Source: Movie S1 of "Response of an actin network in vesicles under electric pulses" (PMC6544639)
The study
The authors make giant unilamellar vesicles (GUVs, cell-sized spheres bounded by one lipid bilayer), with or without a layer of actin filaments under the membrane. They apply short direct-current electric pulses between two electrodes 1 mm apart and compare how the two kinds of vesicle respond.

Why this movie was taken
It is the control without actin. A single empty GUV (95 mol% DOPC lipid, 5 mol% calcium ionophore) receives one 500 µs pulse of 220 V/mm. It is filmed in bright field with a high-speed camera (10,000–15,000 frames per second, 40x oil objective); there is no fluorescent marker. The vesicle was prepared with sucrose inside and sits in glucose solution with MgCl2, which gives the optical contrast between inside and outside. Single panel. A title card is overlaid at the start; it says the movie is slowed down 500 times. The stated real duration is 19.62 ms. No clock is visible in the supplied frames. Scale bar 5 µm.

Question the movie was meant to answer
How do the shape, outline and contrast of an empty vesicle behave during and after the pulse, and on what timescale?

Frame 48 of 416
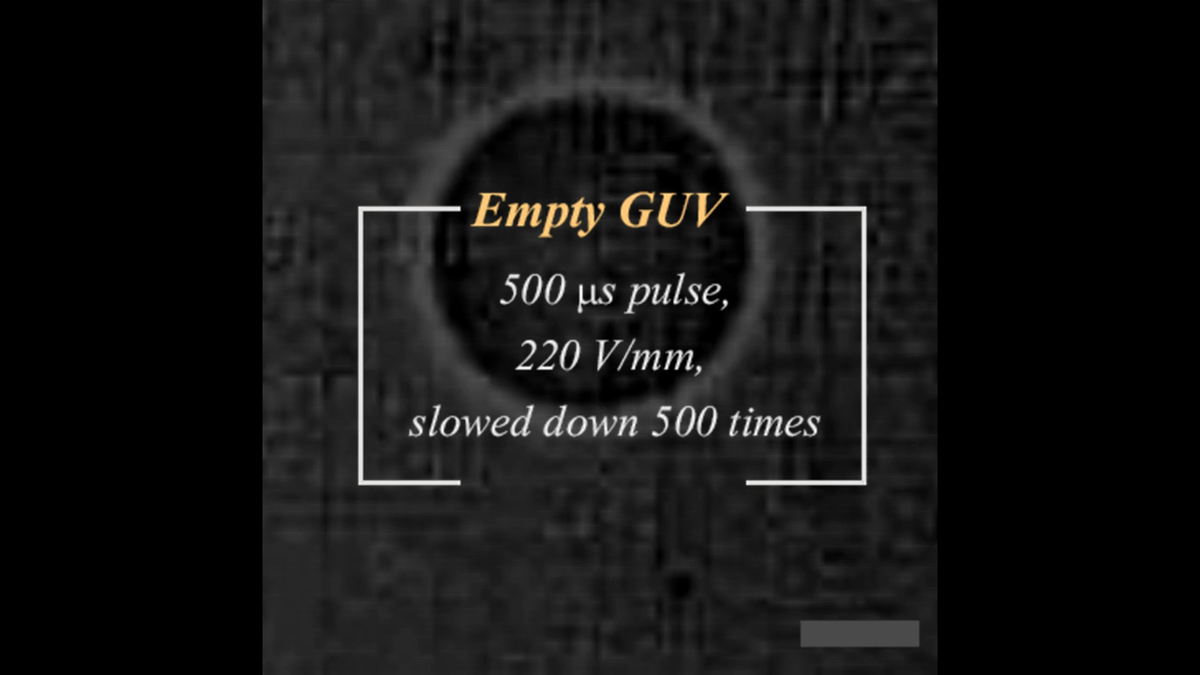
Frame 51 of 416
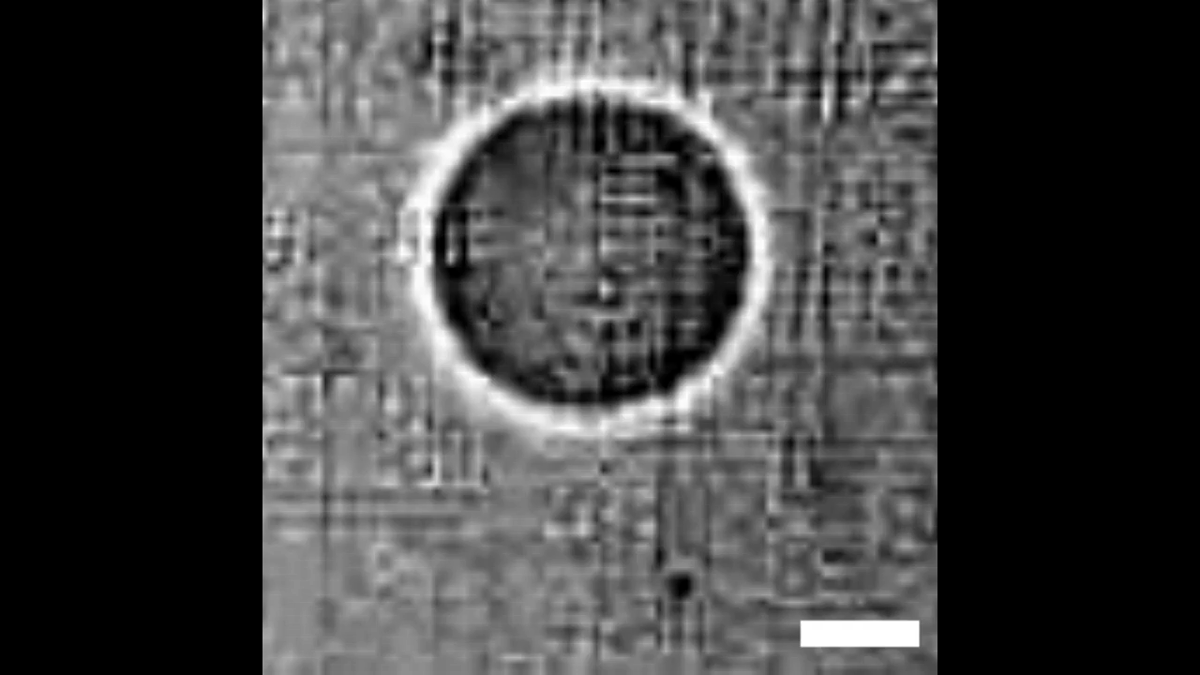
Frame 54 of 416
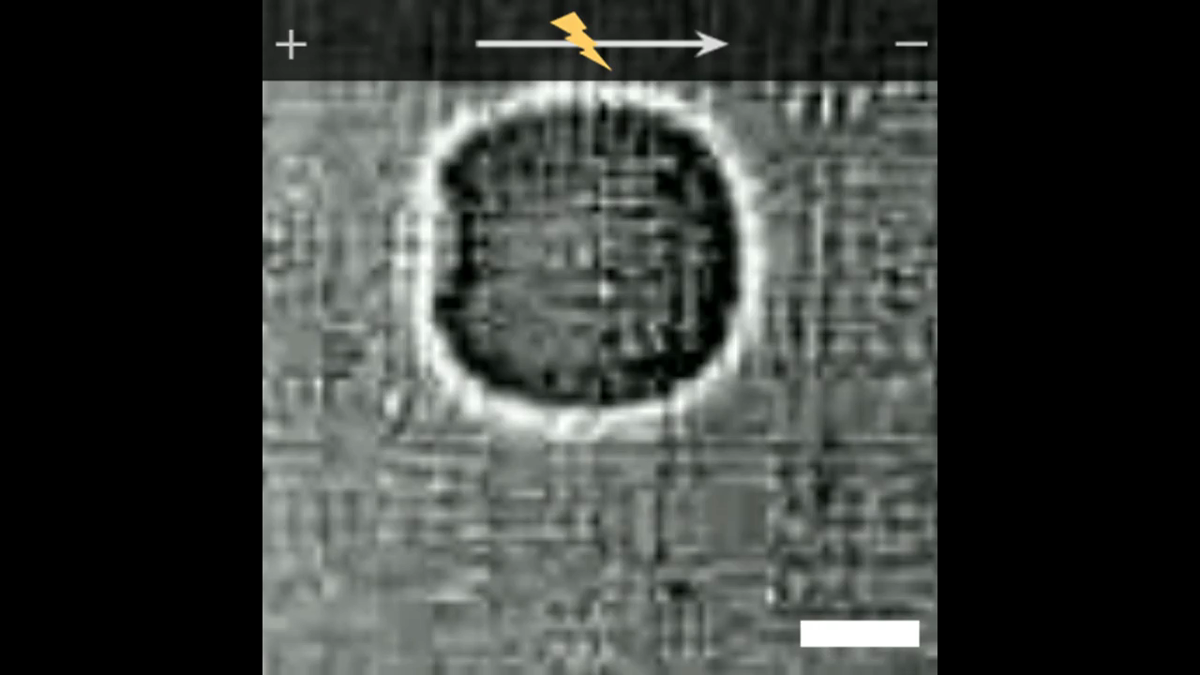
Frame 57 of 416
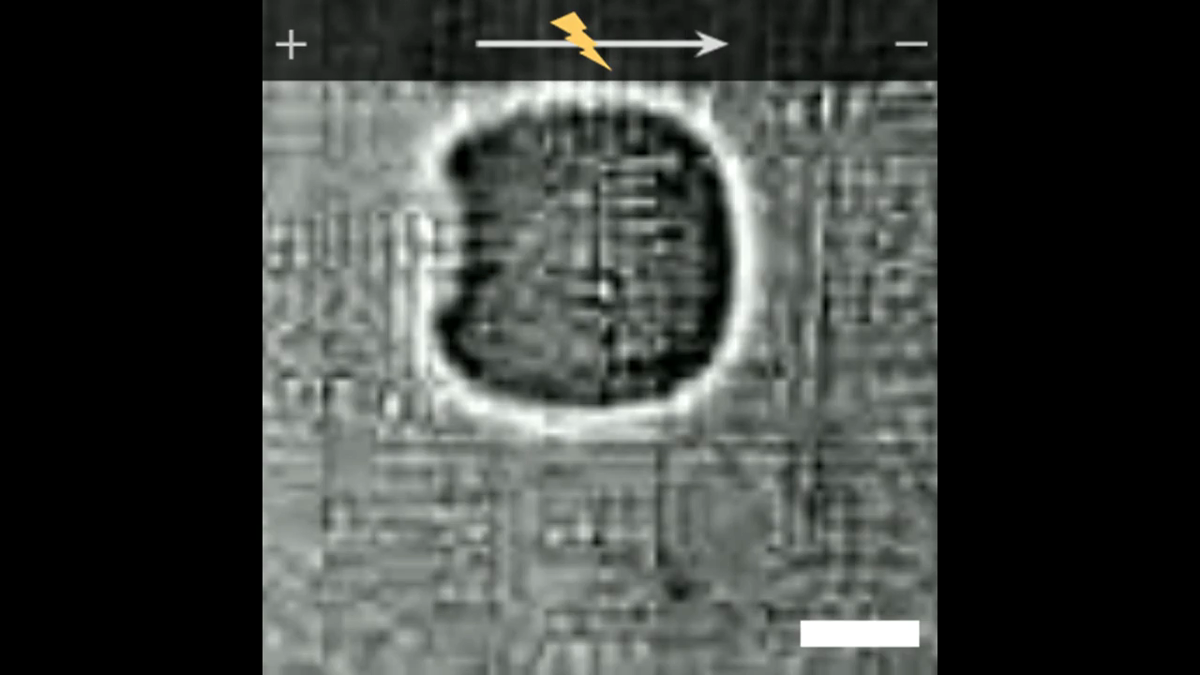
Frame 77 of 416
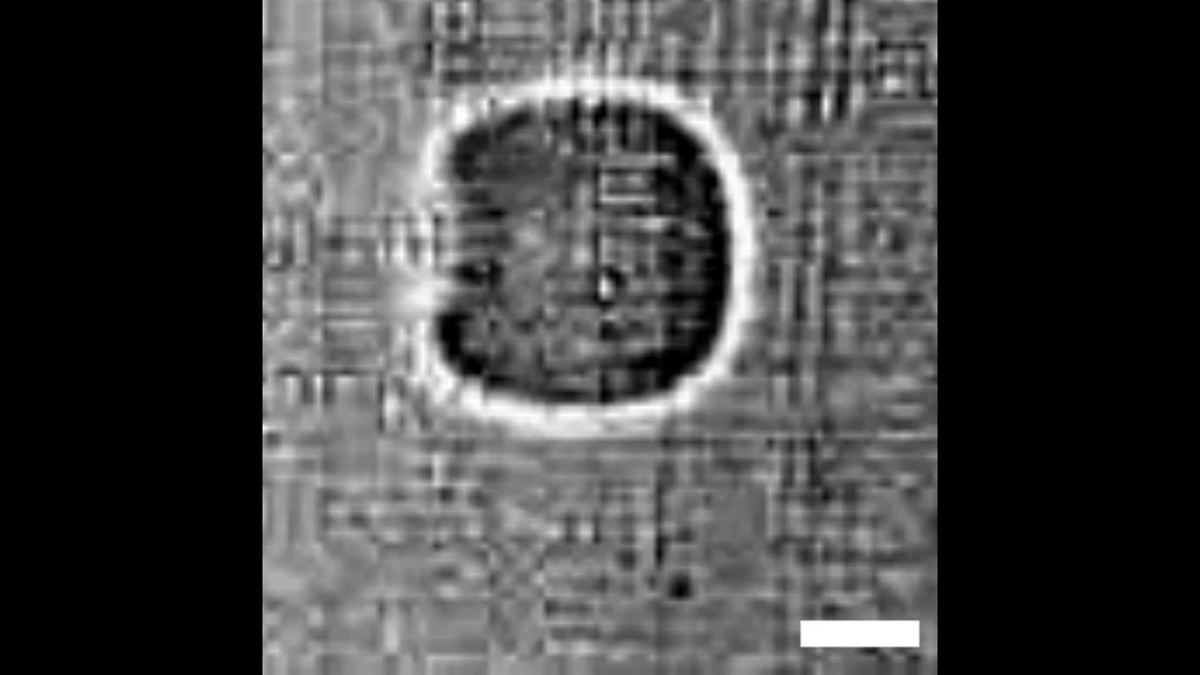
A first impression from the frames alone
The vesicle caves in at the anode-facing pole only, while the cathode-facing pole merely flattens. Seen: the sphere first becomes a rounded square (54), then the anode-facing wall turns concave between two dark shoulders (57-69). The cathode-facing wall straightens but stays convex and sharp. Established: an uncharged insulating shell is charged equally at both poles, and salt outside sugar-filled vesicles is known to give flattened or square shapes that are roughly symmetric. A concave wall also needs local inward force or local loss of tension, which Maxwell flattening of a taut sphere does not obviously give. Inference: something polarity-dependent acts here, such as one-sided poration and discharge, electro-osmotic flow through pores, or Mg2+ entry. A resting potential from the ionophore would probably be tens of mV, small beside the roughly 2 V induced, so it is a weak explanation. Another reading is that the space between the shoulders is already an open pore with in-curled lips. One vesicle cannot exclude a pre-existing defect at that spot.

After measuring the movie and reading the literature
Shocked vesicle dents, then gapes, on one side
In the one actin-free vesicle filmed (1 of 1), the wall facing the positive electrode caved in during a strong electric pulse and then lost its sharp edge for milliseconds, most simply because a large pore opened there, while the opposite wall only flattened; whether polarity chose the side is untested.

The tests that would decide the cause are missing: no reversed pulse, no second porated empty vesicle, no membrane dye. What follows is one vesicle, one pulse.

The first reader saw something real. Before the pulse both poles bulge equally (+1.01 um). In the first pulse image the anode-facing wall is already concave (-0.32 um) and in the next deeper (-0.66 um); the cathode-facing wall flattens to +0.51 um but stays convex. Late scatter is 0.05 um. The background does not move sideways, the dent survives subtraction of the pre-pulse image, and Fig. 2 B2 shows it. Cautions: it is about four camera pixels deep, the measures disagree at frames 60 and 77-81 where the rim is split or faint, and both poles move inward by comparable amounts, 1.2 and 0.85 um. The asymmetry is of shape and pace.

The next event gives the likeliest meaning. The anode rim has full contrast in the first dented image (217), falls to 155 and 143 during the pulse, stays near 134 through frames 120-200, and partly recovers (178). The cathode rim never fades. The authors call this vesicle porated, with a pore observed, and show an unporated empty vesicle in the same direction that by eye has no dent. So the dent most simply belongs with one-sided poration: poles flattened by ion forces, as the paper cites, and one giving way. That the membrane was intact when first concave rests on a single image, and speaks against a visible pore as the dent's first cause. Interior contrast shows no clear loss and no outflow was found, so exchange through the pore is not shown.

Whether polarity chose the side is untested. Earlier weaker pulses could leave a weak spot, and the same group found macropores on both sides of other vesicles. The dent recurs in 0 of 1 testable other movies: S2 has none, though its anode-side wall moves inward, and its actin and weaker field make it a poor comparison. A resting potential is a poor cause beside an induced 2.2 V (calculated).

The paper prints the dent and calls the event a pore, but the parts read never describe the concavity or compare the walls. One-sided pores are known, with conflicting sides in cells. The nearest paper opened, PMC5859178, has pores on either side; what is left is the order dent, then rim loss, in one vesicle.

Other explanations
Probabilities overlap, since rivals 1 and 2 can hold together with the best explanation.
1. Polarity-selected inward push on intact membrane, e.g. unequal Mg2+ and Cl- arrival at the two poles (about 20%). For: dent precedes rim loss; the anode wall moves further at 54; the S2 anode wall moves inward too. Against: no dent in S2 or by eye in Fig. 2A2; direction never reversed.
2. The concave outline is already the open pore with in-curled lips (about 15% at 54, about 55% for 60-80). For: contrast loss from 57, dark blobs at the shoulders. Against: full rim contrast at 54.
3. Generic concave flattening of both poles, one side further along (about 15%). For: Fig. 3B draws an empty-GUV contour concave on both sides at a/b = 0.52. Against: the cathode wall never goes concave here.
4. Resting potential (under 5%). Induced voltage 1.5RE = 2.2 V (calculated from Eq. 1); A23187 is an electroneutral exchanger (established knowledge).
5. Focus, compression or overlay artefact (about 3%). Against: still background, other walls stay sharp, dent printed in Fig. 2B2.

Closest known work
Nearest opened: PMC5859178 (by keyword; same group, earlier): macropores on both cathode and anode sides in binary DPPC:DPhPC GUVs. Same: pole macropores in bright field. Differs: lipids, no dent described in the passages read. Left as new: only that in 1 of 1 DOPC/ionophore vesicle the porating anode-side wall was concave, with a full-contrast rim in one image, before its rim faded.
PMC8188222 (by keyword): neutral POPC GUVs, macropores as a broken halo, oblate shapes with salt; no side preference in passages read.
PMC10919074 (by keyword): macropores in POPC GUVs with polarity marked; no dent in passages read.
PMC5910485 (by keyword): cells; reports disagree on side, and it relays Tekle's idea of many small anode-side and fewer large cathode-side pores, opposite to the opening here.
PMC8588460 (not opened; abstract opening): reported sides in cells inconsistent.
Tekle 2001, 'Asymmetric pore distribution and loss of membrane lipid in electroporated DOPC vesicles': not opened (title); from memory, large pore on the cathode-facing side.
Riske and Dimova 2005/2006: not opened (one guessed id not in the open collection).

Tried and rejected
Drift, overlay offset and fixed compression pattern as the cause. The contour tracker with limited slope followed the dent at 57-60 but not from 77. Single-row steepest-gradient positions were corrupted at rows 215-265; the banded half-level measure of a check is better but fails at 60 and 77. Interior contrast stayed between about -28 and -34: no evidence of bulk sugar exchange. Left-side outside brightness wandered between 8 and 19 grey levels: no outflow jet established. S2's cathode edge latched on to a second fringe in many frames, so a whole-vesicle shift is not claimed.

